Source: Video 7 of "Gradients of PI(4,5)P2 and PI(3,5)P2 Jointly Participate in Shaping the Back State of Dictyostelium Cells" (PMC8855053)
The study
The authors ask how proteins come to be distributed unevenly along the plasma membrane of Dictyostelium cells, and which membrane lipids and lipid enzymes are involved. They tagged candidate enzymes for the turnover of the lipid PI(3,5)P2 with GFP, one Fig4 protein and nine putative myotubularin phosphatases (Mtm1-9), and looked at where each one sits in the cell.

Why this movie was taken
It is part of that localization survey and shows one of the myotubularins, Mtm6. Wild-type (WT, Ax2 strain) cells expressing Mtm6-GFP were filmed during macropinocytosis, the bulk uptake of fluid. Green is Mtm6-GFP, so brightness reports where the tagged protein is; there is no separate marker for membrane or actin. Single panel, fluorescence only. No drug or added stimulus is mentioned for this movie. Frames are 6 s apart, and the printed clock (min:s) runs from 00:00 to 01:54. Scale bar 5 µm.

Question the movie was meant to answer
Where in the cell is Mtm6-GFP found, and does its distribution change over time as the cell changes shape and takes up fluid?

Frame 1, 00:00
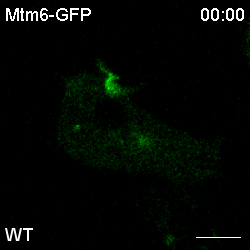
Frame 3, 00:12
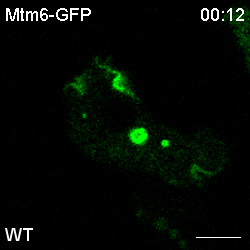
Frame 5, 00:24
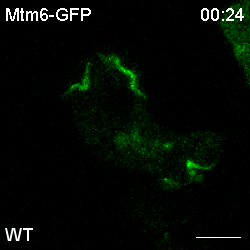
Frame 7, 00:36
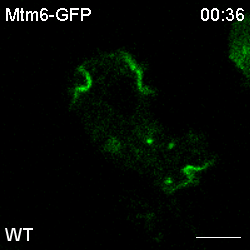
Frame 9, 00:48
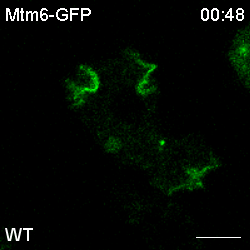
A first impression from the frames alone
A putative myotubularin sits on cups while they are still open, before any vesicle exists. Frames: Mtm6-GFP lines inward-curving, clearly open edge domains from frame 1 to frame 20, with the best profiles in frames 5-9 and 17-20, and it is far stronger there than on the rest of the edge. Established knowledge: the usual myotubularin substrates, PI3P and PI(3,5)P2, are expected mainly on internal vesicles, whereas open cups are rich in PIP3 and active Ras. Inference: Mtm6 may be recruited by PIP3 or a cup protein, and could act on an unexpected substrate, keep 3-phosphorylated lipids off the cup, or serve as a scaffold. The location is probably part of the authors' own result; the mechanism is not explained by the background.

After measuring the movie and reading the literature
Mtm6 marks cups while they are still open
In the one amoeba filmed, a lipid-removing enzyme called Mtm6 coats the drinking cups while they still look open to the outside, and the source paper already reports this and traces it mainly to the cup lipid PIP3.

First, what is missing. This movie is one cell, one plane and one colour. No test here shows which lipid or protein recruits Mtm6, or what it does; that evidence is the paper's.

Dictyostelium drinks by forming cups that close into vesicles. The first reader noticed that Mtm6-GFP, a predicted phosphatase for lipids usually found on internal vesicles, lines cups that still look open. This is real. In frames 7, 10, 19 and 20, 14 of 14 labelled arcs, about 8 domains, are brighter than all 8 flank traces and than every one of 398 random interior lines per frame (maximum 26-29). Eleven arcs are concave, medians 100-156; three are straight or convex, 71-114. My first contrast used flanks that read at or below the cell interior, so I have lowered it to roughly 5-8 times for concave arcs. No bleaching or repeated frames explain it.

Two details go against the reader. Bright internal bodies exist from frame 2, so 'before any vesicle exists' holds at most per cup. And three of 14 arcs are not cup-shaped, so the label follows a front domain and not the cup shape alone. One left cup goes from open to a compact blob by frame 12; sealing is not proven.

Folded membrane is unlikely. Traced in the same way, Teep1-GFP in Video 1 is dim at the concave front (35-58) and bright at side or rear (96-127; a check, one trace discarded), and PIP2 reporters are not specially enriched at cups. Neither is a neutral membrane marker. No other movie shows Mtm6; Fig 5A is this same cell and Fig 5B adds one more.

The proposed cause, PIP3, is the authors' own conclusion: they place Mtm6-GFP at the leading edge and cups, citing this video, and find membrane localization lost in pi3k1-5, enhanced in pten nulls, and PIP3 binding on strips. Ras alone fits worse, since Ras patches persist without PI3-kinase. A bridging protein stays possible: binding used lysate and no PH domain is annotated. Internal bodies remain in pi3k1-5.

The function remains open. Mtm6 acts on PI3P and PI(3,5)P2 in vitro. The authors infer front removal of PI(3,5)P2; a later reporter found no specific plasma-membrane pool, whereas mammalian relatives act on PI3P there.

Verdict: a sound observation in one filmed cell, already reported and largely explained in the source paper.

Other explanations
1. Extra or folded membrane at cups, about 0.04. For: no uniform marker in this movie. Against: Teep1-GFP, traced the same way in Video 1, is dim at the front (3 concave arcs 35-58, front edge 47) and bright on side or rear (96-127) (hand-placed, 1 cell); a fourth Teep1 concave trace gave median 2 because it left the cell and is discarded. Nodulin and PH-PLCdelta are not specially enriched at cups in Fig 3C. These are lipid-selective proteins, not neutral markers, so the test is indirect.
2. Cup protein or active Ras as main recruiter, about 0.08. For: no annotated PH domain; Ras and PIP3 patches coincide. Against: Ras patches persist in PI3K nulls and do not expand correspondingly in PTEN nulls, unlike Mtm6.
3. PI(3,4)P2 as main recruiter at open cups, about 0.05. For: strip binding. Against: weaker spot; authors cite weak labelling of cups by PI(3,4)P2 sensors.
4. Overexpression enlarging the signal, about 0.1; untested. It would not by itself explain PI3K dependence.
Rivals can overlap, so figures need not sum to 1.

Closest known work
Nearest, opened: PMC8855053 (the source). Same movie, same finding, and the PI3K/Pten tests of mechanism. Left as new: only a rough count and contrast, and the remark that some labelled edge is not concave, which fits its own 'leading edge' wording.
PMC5154761 (opened, passages): Dictyostelium cups built on PIP3, Ras and Rac patches; no myotubularin in passages read.
PMC10309190 (opened, passages): PI(3,5)P2 reporter SnxA; plasma-membrane signal only after fixation, judged non-specific; bears on substrate, not location.
PMC10849561 (opened, passages): mammalian GFP-MTMR2/3/4/7 at the plasma membrane, controlling PI3P; no cups or PIP3 recruitment in passages read.
PMC7614961 (not opened; search abstract only): PIP3 domains stretch almost to the cup lip.
Eight searches returned no other myotubularin at open Dictyostelium cups; open literature, titles and abstracts only.

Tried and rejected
Automatic outline and rim ratios: outline bridged over cups and its interior null included cup arcs and the saturated body (null p95 84-249, above many rim values); not used. Replaced by traced arcs and a null that excludes bright signal. The first contrast of 6-20 times was cut to about 5-8. One Teep1 trace fell outside the cell (median 2) and was dropped. Neighbouring cell as a second case: cut by the border. Splicing, bleaching, saturation: not the cause. A strictly concave label: rejected, 3 of 14 arcs are not concave.

